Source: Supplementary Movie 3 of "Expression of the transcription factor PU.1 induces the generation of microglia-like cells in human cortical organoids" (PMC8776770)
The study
The authors grow human cortical organoids from embryonic stem cells, switch on the myeloid transcription factor PU.1 in a fraction of the cells with the aim of obtaining microglia within the organoid, and test what these cells are and how they respond to amyloid-β.

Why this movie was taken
It is part of the basic description of the induced cells in living organoids. Organoids were made by mixing 10% of a human stem cell line (BC61, carrying doxycycline-inducible PU.1-IRES-eGFP and rtTA at the AAVS1 locus) with 90% unmodified parental cells. Green is eGFP, which reports expression of the PU.1 transgene; it does not by itself prove cell identity. Unmodified cells are unlabelled. Single panel, live confocal imaging; no amyloid-β is mentioned for this movie. Organoid age is not stated for this movie (the methods mention live imaging at about day 60). Printed clock (h:min:s) runs from 0:00:00 to 1:39:08; frame interval not stated. Scale bar 10 µm.

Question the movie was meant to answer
What shapes do the GFP-positive cells have, and do their shape or position change over about 100 min?

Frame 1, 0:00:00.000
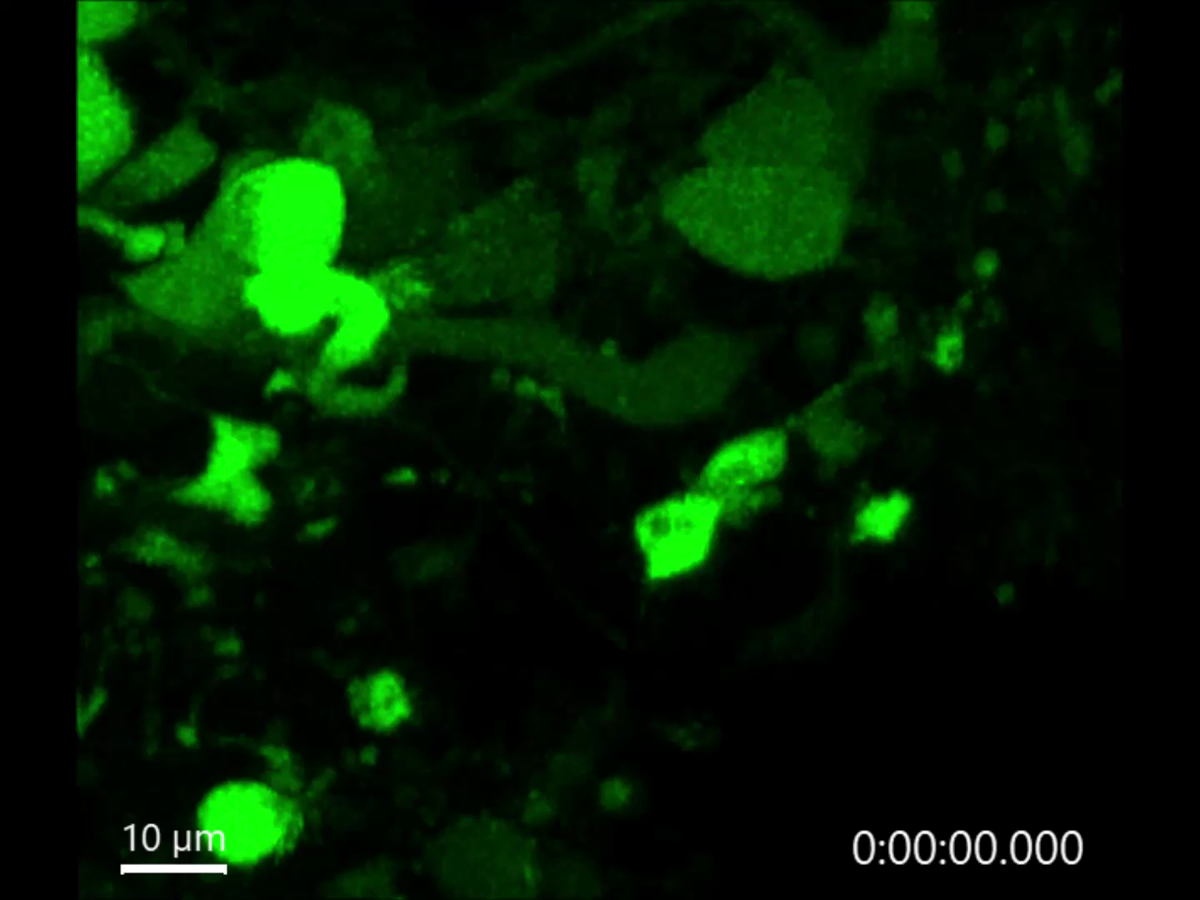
The tissue is a living human cortical organoid, a mosaic in which unlabelled parental cells surround a minority that can be induced by doxycycline, through rtTA, to make PU.1. PU.1 is an ETS-family factor that drives myeloid gene programmes. Real microglia arise from yolk-sac progenitors rather than neuroectoderm, so forced PU.1 is meant to supply cells that cortical organoids normally lack. Brain microglia extend and retract processes within minutes and engulf debris; this movie asks whether the induced cells change shape or position over about 100 minutes.

At the start, the eGFP-positive cells are very unequal, so transgene expression probably differs from cell to cell, though depth also affects brightness. Large, smooth, dimmer cells, some over 15 µm across and one drawn into a thick process, lie beside intensely expressing compact cells of roughly 5–9 µm. One angular compact cell has round gaps in its eGFP, probably vacuoles or phagosomes that exclude cytosolic protein, and its neighbour appears to continue into a thin process. Other bright profiles are rounded, lobed or curved. The many small pieces could be processes cut by the optical section, or debris from dying cells. Neither identity nor motility can be judged from one frame.

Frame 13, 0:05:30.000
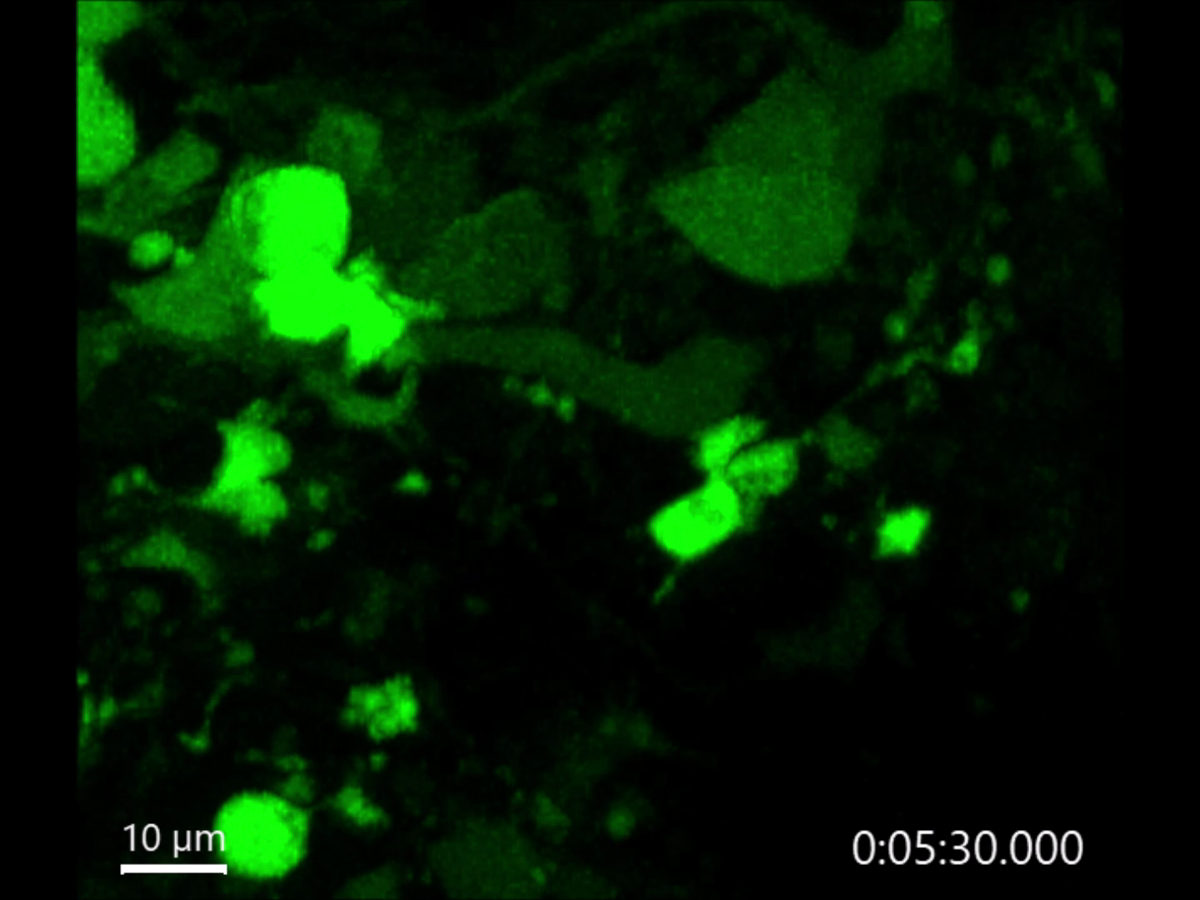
The compact, strongly expressing cells are actively remodelling, while the large dim cells beside them largely keep their outlines. The angular, vacuolated cell changes most. By 2:45 it has a blunt lobe several micrometres long beside its neighbour, joined to the body by a narrow neck, and a thin process at its opposite end. By 5:30 the lobe leans over the neighbour and the body is rounder and fuller, with its eGFP-free gaps less distinct. Cytoplasm probably shifts between body and lobe, driven by branched actin at the lobe and actomyosin contraction elsewhere, though a second cell entering the focal plane could mimic part of this.

In the bright cluster, the hooked lobe becomes broader and spiky, and the small rosette-like cell redraws its edge. Most cells shift together by about 1–2 µm, which is sample drift, not migration. Native microglia remodel processes on a similar minute scale, but this motility alone does not establish identity.

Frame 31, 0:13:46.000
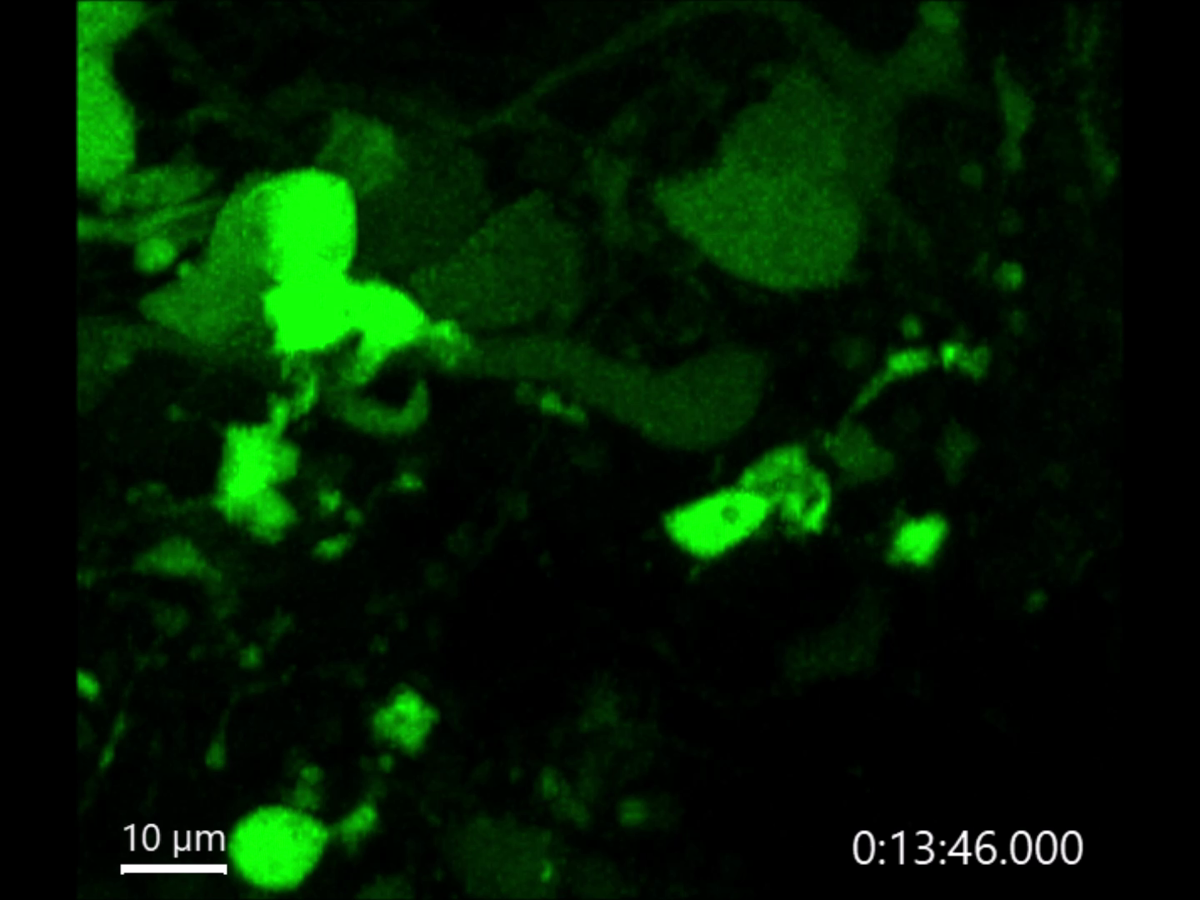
The vacuolated cell swaps one protrusion for another while its body barely moves, so it is probing its surroundings rather than migrating. By 8:16 the lobe beside its neighbour has thinned to fragments and the thin process at the opposite end is nearly gone. By 11:01 ragged extensions emerge on both sides of the neighbour. By 13:46 those on the lobe's side have gone, and a curved, looped sheet lies over and beyond the neighbour, several micrometres forward in under three minutes. That speed suits actin-driven ruffling, with contraction withdrawing the old lobe. The loops resemble phagocytic or macropinocytic cups, but no uptake is visible and the neighbour itself may be reshaping.

Nearby, a thin process forks at its tip by 8:16, opens into a cup by 11:01, then elongates until a bright knob lies against a small round body. The cluster's spiky lobe smooths and extends a ruffled tip. The round compact cell keeps a smooth body but is also probing: beside it a ruffled fan lies apparently detached at 8:16, becomes the tip of a thread about 8 µm long at 11:01, and is a bright knob on a short stalk by 13:46. The large dim cells hold their shape, so motility is not shared by all expressing cells.

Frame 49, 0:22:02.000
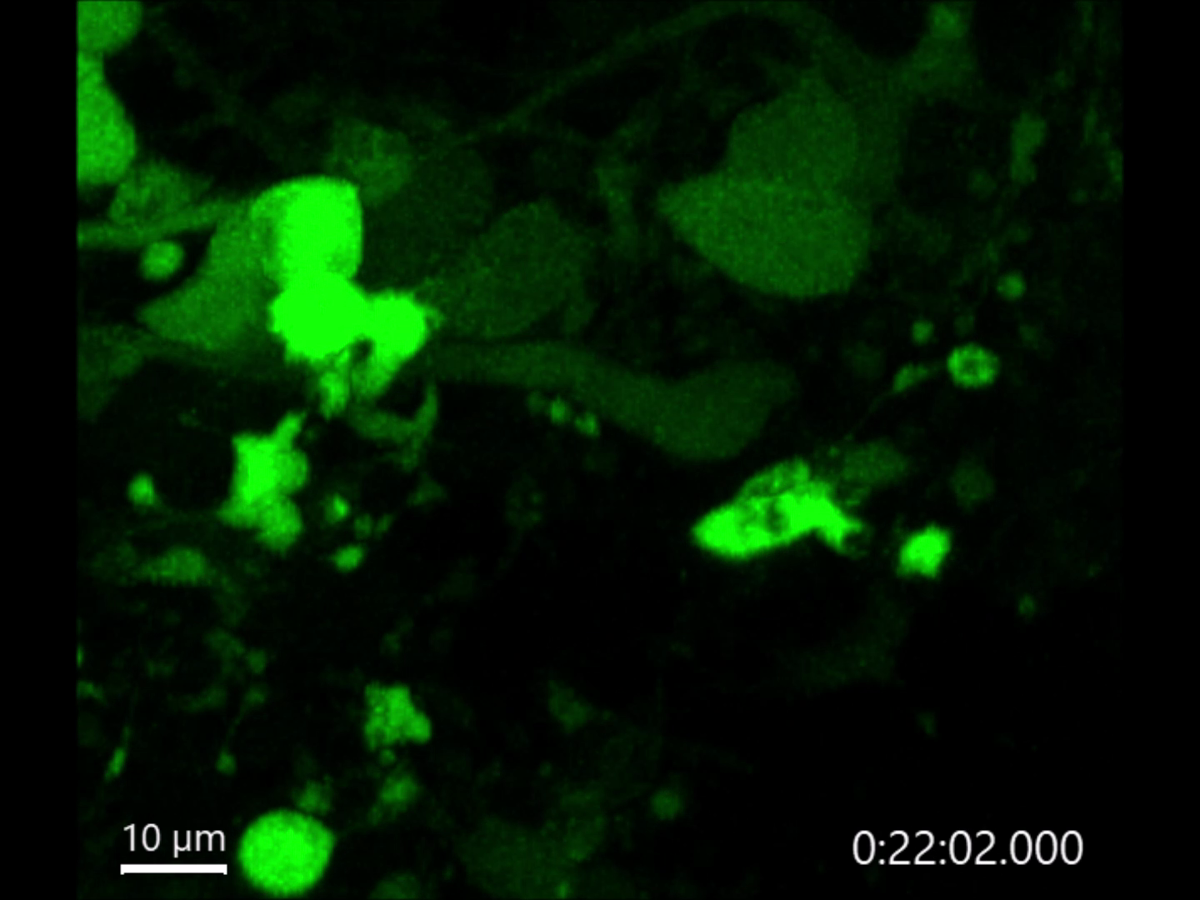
The vacuolated cell now follows its protrusions forward. By 16:31 it has pulled in the looped sheet, and dense cytoplasm surrounds an eGFP-free compartment about 3 µm wide, roughly double the gap seen before. This could be fusing vacuoles, a macropinosome or a phagosome, or the same vacuole cut nearer its middle; no cargo entry is visible. The shape holds through 19:16. Then by 22:02 the cell pushes out a forked, strongly eGFP-filled arm toward the small angular cell, and its rear advances 1-2 µm beyond the sample drift. Actin-driven extension with rear contraction probably explains this. Its neighbour meanwhile narrows to a band along its flank, so the cell is sliding over it, drawing it in, or the neighbour is leaving the focal plane.

On the nearby thin process, the swelling lies closer to the base at 16:31 and nearer the tip at 19:16. The small round body that the process had reached is still separate at 16:31, but by 19:16 a thick-walled cup occupies its place and by 22:02 a ring 4-5 µm across. The process may be wrapping that body, or the body may itself be hollowing. The cluster's lobe retracts its ruffled tip, sprouts spikes, then rounds up. The round compact cell keeps a frayed process out from a steady body, and the large dim cells remain stable.

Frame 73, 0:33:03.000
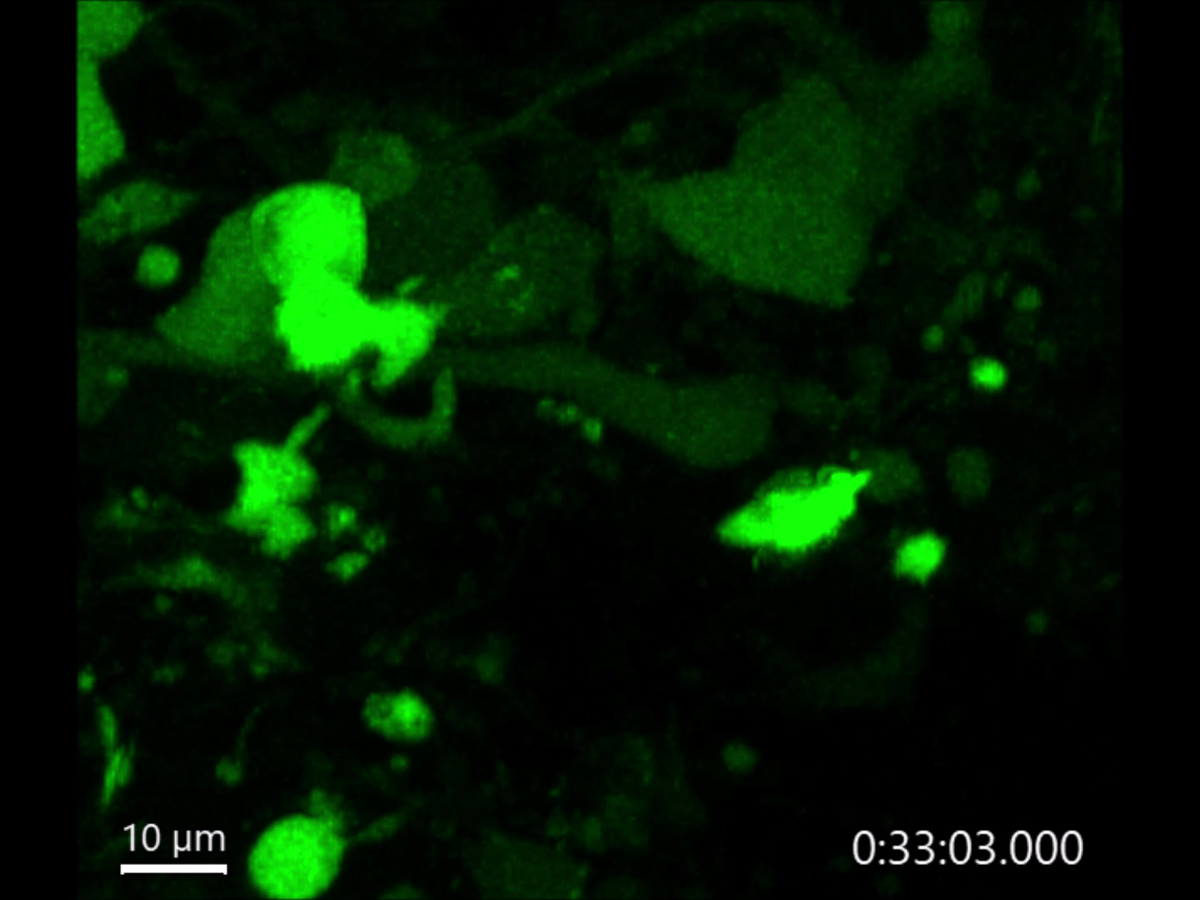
The vacuolated cell tests several directions in turn. By 24:47 it has withdrawn its forked arm and become a smooth oval around its eGFP-free compartment. A lobe reaches toward the small angular cell again by 27:32, but is gone by 30:17, replaced by a thick protrusion beside a small dim body. By 33:03 this tapers to a point while the rear has advanced about 2 µm beyond drift, shortening the cell. Actin-driven protrusion and rear contraction probably alternate. The compartment is not visible at 33:03, through shrinkage or a shift out of plane, though the saturated eGFP could also hide it. Its original neighbour is now only a thin rim along the cell's flank, as if covered, drawn in or leaving the plane; no whole labelled body appears inside the cell, so engulfment is not shown.

The nearby ring becomes oval, then a crescent, then a dense bead about 3 µm wide on a barely visible process. The small body is no longer separate from it, so wrapping and a change of form in that body remain equally possible.

The round compact cell stretches its process to about 11 µm by 24:47, gathers it into a thick, ruffled, necked arm of about 7 µm by 27:32, then thins it again by 30:17. Meanwhile the rosette-like cell rounds up and the cluster's lobe fans out spikes. The large dim cells remain comparatively stable.

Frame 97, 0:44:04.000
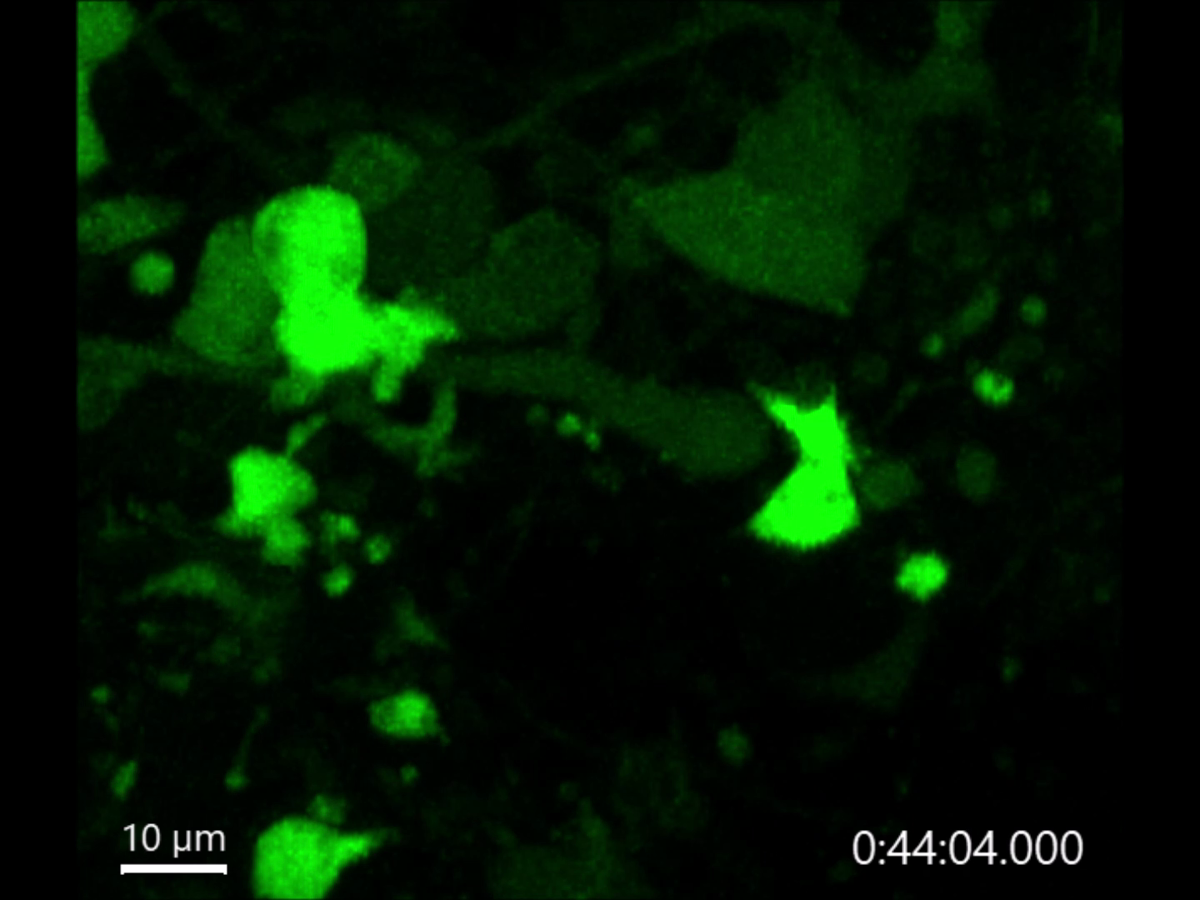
The vacuolated cell now reorganises its whole body to send out a long arm, and its rear is drawn along by about 3 µm beyond drift, so probing and slow creeping are combined. By 35:48 it has pulled back the point beside the small dim body and spread a ragged, gap-riddled sheet on the opposite side. By 38:33 that has shrunk to a stub under a smooth body. By 41:18 an arm roughly 13 µm long, with a looped tip, runs between two dim profiles to near the large dim cell; contact is not established. Extension of at least 4-5 µm/min is slightly faster than brain-slice microglial processes homing on damage, about 3.8 µm/min [PMC12993954], and suits actin assembly plus contraction driving cytoplasm forward. By 44:04 the arm has shortened by about 5 µm, thickened and forked, as if cytoplasm had flowed in. The rim of the original neighbour is no longer distinguishable by 41:18.

The nearby bead alternates between solid and hollow, which changing form or focus could produce. The cluster's lobe sends out a thin spike of about 8 µm, then frays and shortens it, and the round compact cell ends teardrop-shaped with a tapered process. The outline of the large dim cell turns gradually from rounded to pointed, more like a slow change of optical section through a tapering cell than active remodelling.

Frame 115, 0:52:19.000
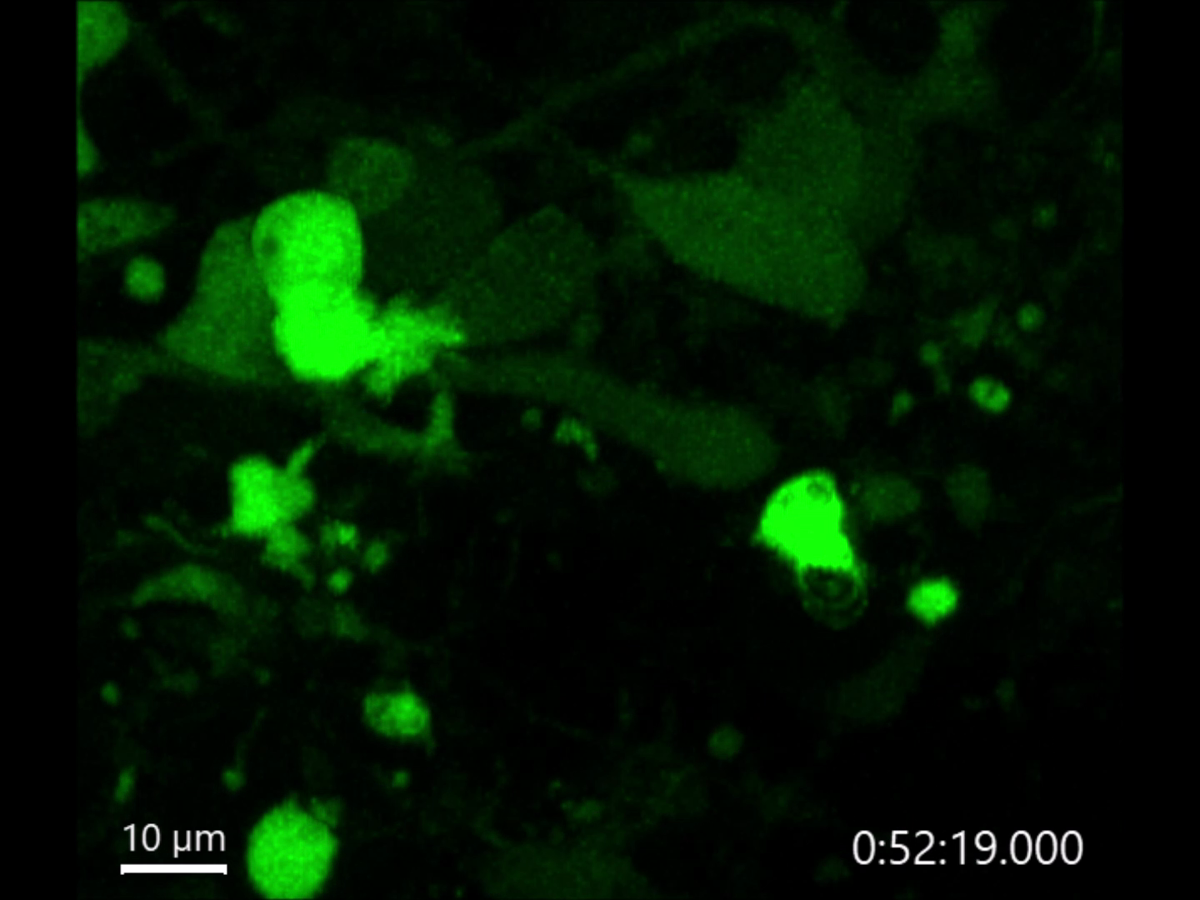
The vacuolated cell reverses its protrusive side without travelling: its body stays in place apart from slight drift while it withdraws one arm and builds membrane at the opposite end. By 46:49 the forked arm is a knobbed stub, and the former rear bears a ragged, fingered sheet. By 49:34 that sheet has gone, spikes fringe the side toward the small compact cell, and an eGFP-free compartment of about 1.5 µm is visible. By 52:19 the body has rounded, and a thin-walled ring about 6 µm across, with a smaller ring inside, bulges from that general side. Because cytosolic eGFP is sparse inside it, this is unlikely to be a simple bleb; probably it is a curled ruffle or a macropinocytic or phagocytic cup. Closure and unlabelled cargo cannot be judged.

The cluster's lobe briefly forms a loop at 46:49, then fans out spikes again, while the round compact cell retracts its tapered process and stays round. The large dim cells hold their shape.

